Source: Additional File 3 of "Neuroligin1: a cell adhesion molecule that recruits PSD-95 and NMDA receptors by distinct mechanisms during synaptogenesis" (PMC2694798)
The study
The authors culture rat cortical neurons on astrocytes and use live imaging, artificial clustering of neuroligin and biochemistry to study how neuroligin1 (Nlg1), a postsynaptic adhesion molecule, and other postsynaptic proteins behave around the time synapses form.

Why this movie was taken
It is one of the recordings of a dendrite and an axonal growth cone from neighbouring neurons, at 5 days in vitro, when synapse formation is just starting. One neuron expresses GFP-Nlg1 (green: tagged Nlg1 in its dendrite). The other expresses mCherry (red: fills the cell so its axon can be seen). Single two-colour panel, 60x oil objective. The printed clock runs from 00:00:00 to 01:03:20 (h:min:s), with frames about 25 s apart; its zero is the start of the movie, not necessarily a biological event. No scale bar is visible in the frames supplied.

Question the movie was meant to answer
How do the distribution of Nlg1 and the shape of the dendrite behave over time in relation to a nearby axon, and on what time scale?

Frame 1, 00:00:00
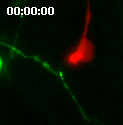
Two neurons are meeting at the age when cortical synapses begin to form. One displays GFP-tagged neuroligin1 (Nlg1) along a dendrite, while the other, filled with mCherry, has sent an axon whose growth cone has arrived beside it. From other work, Nlg1 spans the dendritic membrane, binds neurexins on axons, and links through intracellular scaffolds to postsynaptic proteins. It can reach a contact by diffusing in the membrane, by travelling in vesicles, or by moving within pre-assembled clusters. The experiment asks whether the axon's proximity redistributes Nlg1 or reshapes the dendrite, and whether this takes seconds, minutes or longer.

At this starting point, Nlg1 is already unevenly distributed: the dendrite carries it diffusely, with broader accumulations in its swollen segments and small puncta along its thin distal stretch. A compact, intense cluster sits at a bend close to the growth cone, but one frame cannot show whether the axon recruited it or it was there beforehand. The growth cone has a broad, dimmer fan and a bright lobe on the dendrite's side, probably its thickest cytoplasm, since mCherry reports volume. A gap separates the labelled cells, so no contact is evident, although filopodia too thin to hold much mCherry could already bridge it.

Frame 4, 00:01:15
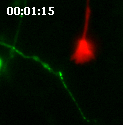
The growth cone is remodelling within seconds, while Nlg1 in the dendrite stays largely in place. Over 75 s the axon's thick cytoplasm shifts back from the dendrite-facing lobe toward the axon neck, and the thin veil on the far side withdraws. By 50 s short, finger-like protrusions extend from both front corners, and by 01:15 a thin fan fills the space between them. This order fits filopodia pushed out by actin polymerization, followed by a lamellipodial veil spreading between them, as known from other growth cones; actin itself is not labelled here. The growth cone has drawn away rather than advanced: as its lobe withdraws, the gap to the Nlg1 cluster widens by about half.

The compact Nlg1 cluster keeps its place at the bend even as the nearby lobe withdraws, so it does not track the growth cone's bulk over this short time. It may be anchored by scaffolds or held by a contact that mCherry does not reveal.

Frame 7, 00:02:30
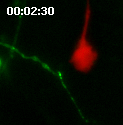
The growth cone now turns its reshaping into forward extension. Its leading edge pushes out first, a thin veil smoothing over by 01:40 while the thick cytoplasm is still packed against the axon neck. That cytoplasm then flows forward, filling the dendrite-facing half by 02:05 and spreading almost evenly by 02:30, as the rear narrows into a taper continuous with the axon. This sequence resembles the protrusion, engorgement and consolidation known from other growth cones, where actin drives the front and microtubules and organelles follow. Here mCherry shows only the cytoplasm, and its fall in peak intensity probably means the same volume is spread flatter.

The axon extends alongside the dendrite more than toward it: its front draws roughly level with the compact Nlg1 cluster, but a lateral gap remains. The cluster still holds its place, supporting stable anchoring. Puncta in the thin distal dendrite vary slightly in brightness, too little to call transport or recruitment.

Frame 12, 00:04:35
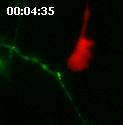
The growth cone gives up straight-ahead extension and swings toward the dendrite. The consolidation suggested at 02:30 was brief: by 02:55 the side away from the dendrite begins to collapse, and by 03:20 the growth cone is a narrow wedge with its cytoplasm packed at the front. Within another 25 s that thick cytoplasm lies back toward the rear, while a thin veil spreads on the dendrite side and persists to 04:35. Its far side becomes notched, leaving a pointed spur near the neck, probably a retraction remnant or new protrusion. This asymmetry fits actin-driven protrusion on one side and withdrawal on the other. It could be a response to the dendrite or routine exploration.

The gap to the Nlg1 cluster narrows but remains visible, and the cluster persists without clear brightening, shifting slightly with the neighbouring distal dendrite, so the shaft itself probably flexes. Upstream, a faint packet of Nlg1 moves distally from a bend in the shaft toward the next swelling, standing apart from it by 04:35. This could be membrane cargo under transport or a travelling bulge of the shaft. It is still far from the axon, so nothing yet shows recruitment there.

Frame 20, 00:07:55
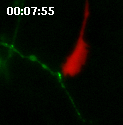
The growth cone completes its swing and reaches the dendrite almost exactly at the compact Nlg1 cluster. By 05:50 one front corner points at the cluster while thick cytoplasm gathers behind it, packing tightest at 06:15 behind a thin, ragged veil. From 06:40 that cytoplasm flows forward as the corner lengthens, and the far side is drawn in. By 07:30 the edges are nearly touching, and they remain so at 07:55, so the earlier protrude-then-fill cycle is now directed at the dendrite. Light microscopy cannot prove membrane contact.

Because the cluster was there before this approach, the axon's arrival now did not create it. It could mark a favoured adhesive site, or the growth cone could be returning to an earlier contact, or meeting it by chance. It does not clearly brighten, although Nlg1 signal just distal to it looks broader at 07:55, in a single frame. Upstream, two Nlg1-bearing swellings become one by 05:50, the proximal one apparently shifting distally. This could be moving membrane cargo or shaft remodelling, and it stops well short of the axon.

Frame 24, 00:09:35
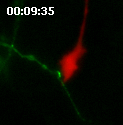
The growth cone converts its first approach into a longer apposition, sliding a pointed front along the dendrite just past the Nlg1 cluster. From 08:20 the corner nearest the dendrite extends distally while the far side draws in. By 09:10 the tip meets the thin distal shaft, and mCherry and GFP-Nlg1 edges overlap slightly there at 09:35. Thick cytoplasm packs behind this tip at 09:10 as the neck narrows, then spreads modestly by 09:35, when the far side puts out new corners. The axon is probably using adhesion to the dendrite to steer its protrusion and draw its bulk forward, although contraction of the rear alone could produce this compaction.

Nlg1 does not follow the tip. The cluster, a pair of closely spaced puncta, holds its place and shows no sustained brightening, and the broader distal signal noted at 07:55 fades by 08:20, so it was not lasting recruitment. Upstream, the large Nlg1-bearing swelling flattens along the shaft by 09:35, suggesting local remodelling. Nearly two minutes of close apposition therefore brings no visible Nlg1 accumulation.

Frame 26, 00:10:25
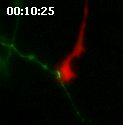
The growth cone now commits its front to the Nlg1 cluster, spreading over it for the first time instead of only lying alongside. By 10:00 the middle of its far side has collapsed, leaving a narrow band of cytoplasm against the dendrite and a separate lobe near the neck. By 10:25 that rear lobe has shrunk to a spur, the link has thinned, and the front has widened again: a dim veil of mCherry overlaps both puncta of the cluster while a new corner protrudes on the opposite side. Adhesion to the dendrite is probably holding the front while the unattached rear withdraws, although the new far-side corner shows that exploration continues. Overlap still cannot separate membrane contact from an axon passing just above or below.

The cluster keeps its place and two-part form without brightening, so coverage brings no visible recruitment within 25 s. Upstream, the large swelling becomes rounder again, so its flattening at 09:35 was brief, reversible remodelling.

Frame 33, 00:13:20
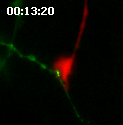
The growth cone consolidates its hold on the dendrite, drawing its bulk up against the Nlg1 cluster and turning the trailing neck into slender axon. By 10:50 the far-side corner has been withdrawn. The rear spur then shrinks, and by 12:30 only a small barb remains on a thin, straighter axon. Meanwhile a pointed tip runs distally along the dendrite by 11:15–11:40, thins around 12:30, and extends again by 13:20. From 12:30 a broad, dim veil also spreads proximally beside the cluster. Protrusion now follows the dendrite in both directions, probably because adhesion stabilizes that side while unattached regions collapse. The straightened axon suggests tension between its shaft and an anchored front, though force is not measured.

The two-part Nlg1 cluster remains at the interface without sustained brightening and shifts only slightly with the neighbouring dendrite. About three more minutes of close apposition therefore reshape the axon far more than they redistribute Nlg1, and the upstream swellings stay separate rather than moving into the contact.

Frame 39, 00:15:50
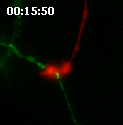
The growth cone reverses its exploration of the dendrite, giving up the distal tip and crossing the shaft at and just proximal to the Nlg1 cluster. From 13:45 to 14:35 the tip pulls back and the cytoplasm compacts beside the cluster, so the distal hold proposed at 13:20 was temporary. A short side protrusion comes and goes on the axon neck. By 15:00 a faint process reaches across the dendrite, thick cytoplasm enters it by 15:25, and by 15:50 much of the bulk lies on the far side as the neck thins. This again fits actin-led protrusion followed by cytoplasmic filling, now faster and directed over the dendrite.

The two-part cluster shifts only slightly and does not clearly brighten, so Nlg1 still looks locally anchored. The distal shaft straightens and swings, possibly tugged by the axon, although its own motility could do this. The nearest upstream swelling elongates by 15:50 but does not enter the contact.

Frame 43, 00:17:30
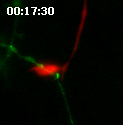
The growth cone moves its bulk proximally along the dendrite, leaving the Nlg1 cluster nearly uncovered. At 16:15 it briefly protrudes a corner on its original side while a faint process reaches out beyond the dendrite. By 16:40 the corner has withdrawn and the process has lengthened; cytoplasm fills it by 17:05. By 17:30 the thick body straddles the shaft and overlaps the nearest Nlg1-bearing swelling, while the rear lobe has collapsed into slender axon, leaving a thin spur beside the cluster. Filling of the successful protrusion and collapse of the rear probably drive this shift.

The cluster keeps its place and two-part form as the growth cone's bulk leaves, so it does not need continuous coverage. The swelling rounds up, but the axon mostly came to it, so their overlap is not recruitment. At 17:30, however, a faint Nlg1 spot lies beside the shaft, within the growth cone's outline, possibly a first short dendritic protrusion. Protrusion is not confined to the contact: a second Nlg1-bearing neurite, crossing the proximal dendrite well away from the labelled axon, puts out a forked filopodium by 16:40-17:30. The dendrite therefore has protrusive neighbours without visible mCherry contact, though an unlabelled axon could be there.

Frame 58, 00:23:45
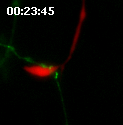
The dendrite now concentrates Nlg1 under the growth cone, at a new site rather than in the old cluster. Between the nearest swelling and the cluster, a small punctum strengthens from about 18:20 and is compact and bright by 20:00-21:40. Nlg1 signal along this short stretch rises by about 70% over its level at 15:00-16:15, while the dendrite upstream fades by about 20%. Thinner overlying axon cannot explain the rise, because mCherry coverage hardly changes and contributes little to the GFP signal. Nlg1 has probably moved in along the membrane or in vesicles and been trapped, perhaps by axonal neurexin; local thickening of the dendrite could add to it. The gain follows the growth cone's arrival on this stretch by only a few minutes. The original cluster separates more clearly into two puncta without brightening.

A faint off-shaft spot at 17:55 is gone by 18:20; another appears beside the shaft from 20:00. At 22:55 the bright punctum itself spreads off the shaft toward the axon, and by 23:45 Nlg1 sits there in a short side branch.

The growth cone meanwhile holds its body in place and samples with its front: a proximal process swells by 19:35, withdraws by 20:50, and is replaced by a pointed front after 22:30. The neck nearly empties around 19:35-20:50 and partly refills. The distal shaft continues to swing toward the proximal side.

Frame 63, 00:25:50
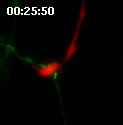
The dendrite extends its Nlg1-bearing side branch along the growth cone as the growth cone draws back. The branch has grown out of the site where Nlg1 had concentrated: it is short at 24:10-24:35, then lengthens by 25:25 along the growth cone's edge toward the axon neck, with a small punctum near its tip at 25:50. Some Nlg1 stays in a second strand that links the branch's base to the old cluster. This is probably an actin-driven dendritic filopodium carrying Nlg1 already gathered at the contact, although the retreating axon could be pulling out adherent membrane. In hippocampal cultures, growth cone contact followed by a new dendritic filopodium has also been recorded, too rarely to test the link (PMC3049770).

The growth cone's proximal front collapses, leaving thin processes at 25:00, one of which may be a retraction fibre. Its bulk shifts back across the dendrite, while the axon shaft above the neck swells and sprouts a side corner by 25:50, suggesting cytoplasm is moving rearward. The original two-part cluster remains in place without clear brightening.

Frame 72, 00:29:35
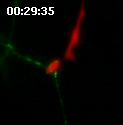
The axon now divides its activity between a compact body held on the dendrite and a new, growth cone-like expansion behind it. The last proximal process is gone by 26:40, and the body shrinks into a smooth oval as the neck becomes almost empty of mCherry. A strand is faintly visible at 28:20, so thinning is more likely than severing. Meanwhile the axon shaft forms a fan by 27:05 and pushes a process away from the dendrite at 28:20. That process retracts by 29:10, and cytoplasm moves back up the shaft by 29:35. Adhesion probably holds the body while the axon tests another direction, though the body could be a stranded remnant.

The dendrite's Nlg1-bearing protrusion and its tip punctum persist along the body without lengthening as the axon withdraws, which makes simple pulling less likely. The nearest swelling narrows and shifts proximally, away from the contact, by 29:10, so its Nlg1 is not visibly being drawn in. The original two-part cluster stays in place without sustained brightening.

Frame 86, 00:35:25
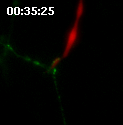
The axon reclaims the cytoplasm it had left on the dendrite and pulls back, leaving only a thin strand at the contact. The rear fan collapses by 31:40, and at 32:30 the neck has refilled, rejoining body and shaft. Within 50 s most of the body's cytoplasm has drained into the axon, where it travels rearward as a bulge through 35:25. The body was therefore still connected, not a stranded remnant as I allowed at 29:35. Contraction behind the bulge or loss of adhesion could drive this. A faint process beyond the strand, pointing proximally at 34:35, is probably a retraction fibre.

The dendrite keeps its Nlg1-bearing protrusion beside the strand but draws it in by about a quarter around 32:55, just as axonal cytoplasm leaves in the opposite direction. Its Nlg1 gathers into one compact tip punctum that brightens to 33:20, probably because the shortened membrane packs it together. Shortening while the axon withdraws argues against simple towing. By 35:25 the protrusion has regained its reach and its Nlg1 is spread along it again, so Nlg1 moves within it. The original two-part cluster stays on the shaft without sustained brightening, shifting only slightly as the dendrite flexes.

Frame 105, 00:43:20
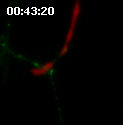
The axon reverses its withdrawal and reinvests in the contact, while the dendrite shoots its Nlg1-bearing protrusion up along the axon. By 36:40 the strand has put out a proximal process, and the rearward bulge is already flowing back down the shaft, packing just above the neck through 37:55-39:10 and draining into the contact by 42:05. The body finally elongates proximally along the dendrite. The retraction at 35:25 was therefore reversible, with the residual strand probably serving as an adhesive foothold.

The dendrite's protrusion crosses the neck and doubles its reach in about 100 s, between 37:05 and 38:45, running into the returning bulge. It grows against the axon's cytoplasmic flow, which favours filopodial growth over passive pulling. Its Nlg1, first spread over the bulge, condenses into a tip punctum by 39:35. From 39:10 to 41:15 the punctum then slides back toward the dendrite as the bulge drains the same way, losing about a third of its reach, and regains most of it by 43:20. This shared movement suggests the tip has adhered to the axon and is carried by it, though retraction of the filopodium could coincide. A faint Nlg1 strand bridges the gap behind it.

The original two-part cluster shifts with the flexing dendrite, without sustained brightening. Nlg1 reaches the axon shaft on new dendritic membrane.

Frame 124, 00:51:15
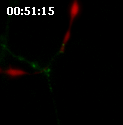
The growth cone turns its return into outgrowth, crossing the dendrite and advancing proximally beyond the contact. By 44:35-45:00 its new process has filled out toward its tip. Cytoplasm transfers from the rear lobe through 45:50 and gathers in a single forward body by 47:30-48:45. That body elongates and reaches the edge of view by 51:15, leaving a slender strand at the crossing. This looks like protrusion, filling and rear thinning again, now converting the contact into an axon-shaft crossing; whether a synapse forms cannot be judged. mCherry nearly disappears from the neck, probably through thinning rather than severing, and general fading makes thin stretches easier to lose.

The dendrite's Nlg1-bearing protrusion spans that neck and still lies on the axon shaft. Its punctum moves farther up until 47:05, lengthening its reach by about a quarter, holds there for a few minutes, and slips slightly back by 51:15. The rise runs opposite to the growth cone's advance, so the cone is not towing it; but cytoplasm in the rear axon withdraws upward at the same time, so the rear axon could be. The original cluster keeps its two puncta, lying close to the crossing by 51:15 as the dendrite flexes, so this is probably not recruitment.

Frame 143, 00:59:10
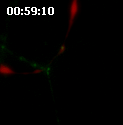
The advancing axon stays connected across the dendrite and now sends cytoplasm back along its own thin shaft. Its front spreads into a wedge at the edge of view by 52:30, and the strand behind it nearly empties by 53:45. From 56:40 mCherry refills the strand from the front, reaching the crossing by 57:55. By 59:10 it has separated into a forward body and a small packet beside the crossing. mCherry reappears in the neck, supporting thinning rather than severing. Local contraction could squeeze cytoplasm in either direction, so advance is not yet fixed.

Behind the neck, most cytoplasm drains rearward, but a small pocket persists around the Nlg1 punctum on the axon and swells again from 56:40. The punctum and pocket slip together toward the dendrite by 52:30, then waver up and down without net advance. The punctum therefore seems attached to the axon surface and mobile with it, though this is not necessarily a synapse. At the original cluster, a third punctum separates from about 51:40, stays distinct through 55:00, then lies farther proximally and dimmer by 56:40, probably a rearrangement of Nlg1 where the protrusion, shaft and axon meet. The whole dendrite is fading, so the loss of distal puncta probably reflects bleaching or focus rather than redistribution.

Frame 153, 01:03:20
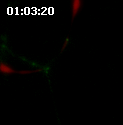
The dendrite's Nlg1-bearing protrusion remains on the axon as its tip punctum moves farther up the shaft, away from the dendrite. The punctum advances slightly by 01:00:25, pauses, then moves steadily from 01:01:40 to 01:03:20, ending about as far out as its previous high point at 47:05, or slightly beyond. The axonal pocket stretches into a thin spindle: its upper end goes with the punctum while its lower end stays nearly still. Because rear cytoplasm is withdrawing up the axon, a pull from above is as plausible as filopodial growth; a faint Nlg1 strand still spans the neck.

Both thin stretches of axon nearly lose mCherry by 01:01:15. The forward one refills from the front body to the crossing by 01:03:20, so cytoplasm is still shuttling and that side was not severed.

The original cluster remains at the crossing, its puncta rearranging slightly without brightening. Over the hour, the dendrite first gathered Nlg1 in a short stretch under the growth cone and then carried Nlg1 onto the axon on a mobile protrusion, each within minutes, while its pre-existing cluster stayed local. Whether a synapse follows cannot be judged.

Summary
The axonal growth cone explores by repeated cycles: actin-driven protrusion (inferred, not labelled), cytoplasmic filling, and rear collapse. After several minutes of reshaping, it reached the dendrite beside a pre-existing Nlg1 cluster by 07:30-07:55, spread over it at 10:25, and crossed the shaft by 15:50. Its bulk then lay over the proximal dendrite at 17:30, withdrew to a thin strand by 35:25, returned by 42:05, and advanced past the crossing by 51:15. Lasting adhesion at the contact probably made these reversals possible.

The dendrite responded locally, in two steps. Between about 16:15 and 21:40, Nlg1 gathered into a new punctum on the short stretch of shaft under the growth cone, just proximal to the old cluster. From 22:55 that site put out a thin Nlg1-bearing protrusion, which lengthened by 25:25. It outlasted the axon's withdrawal, doubled its reach up the axon between 37:05 and 38:45, and then moved back and forth on the axon shaft with a punctum at its tip until 01:03:20. The old two-part cluster stayed at the bend, shifting mainly as the shaft flexed, probably anchored by scaffolds.

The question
Nlg1 and dendrite shape both changed on a scale of minutes, and axonal shape within tens of seconds. Within a few minutes of the growth cone covering it, a short dendritic stretch gained about 70% in Nlg1 signal while the dendrite upstream faded by about 20%. This was some 8-14 minutes after first close apposition. The lasting protrusion began about 15 minutes after apposition, from the same site. The original cluster preceded contact and showed no comparable gain. One recording cannot show that the axon caused these changes. A second Nlg1-bearing neurite, away from any labelled axon, also put out a forked protrusion at 16:40-18:20, but it was gone by 19:35; protrusion therefore does not need visible contact, and persistence may be what contact adds. No dendritic volume marker separates Nlg1 enrichment from local thickening. GFP-Nlg1 in the dendrite shaft fades to about a fifth by the end, so slow changes in the old cluster's share cannot be read late in the movie. No synaptic marker shows whether a synapse formed.

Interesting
1. The Nlg1 punctum on the axon is mobile and often moves with local axonal cytoplasm: toward the dendrite as the bulge drains (39:10-41:15), up the axon as the rear empties (44:35-47:05, 01:01:40-01:03:20). Yet its fastest outgrowth (37:05-38:45) ran against the cytoplasmic flow. It may grow as a filopodium and then be carried after adhering. The movement is clear; the cause is not. Labelling dendritic actin and axonal neurexin, then blocking each, would separate these.

2. Axonal cytoplasm travels as packets in both directions, leaving necks nearly empty that later refill (32:30, 36:40-42:05, 01:03:20). This suggests local contraction and reversible commitment. I am fairly sure of the shuttling, less of contraction. Membrane and microtubule labels with myosin II inhibition would test it.

3. Nlg1 gathers before the protrusion appears, and at the same place. Trapping by axonal neurexin could mark the site and stabilise the filopodium; in hippocampal cultures Nlg1 expression lowers filopodial motility and increases stable axonal contacts (PMC3049770). My confidence in the order is good, in the cause low. Comparing covered and uncovered stretches in many cells, with neurexin-binding-deficient Nlg1 and a dendritic volume marker, would test it.

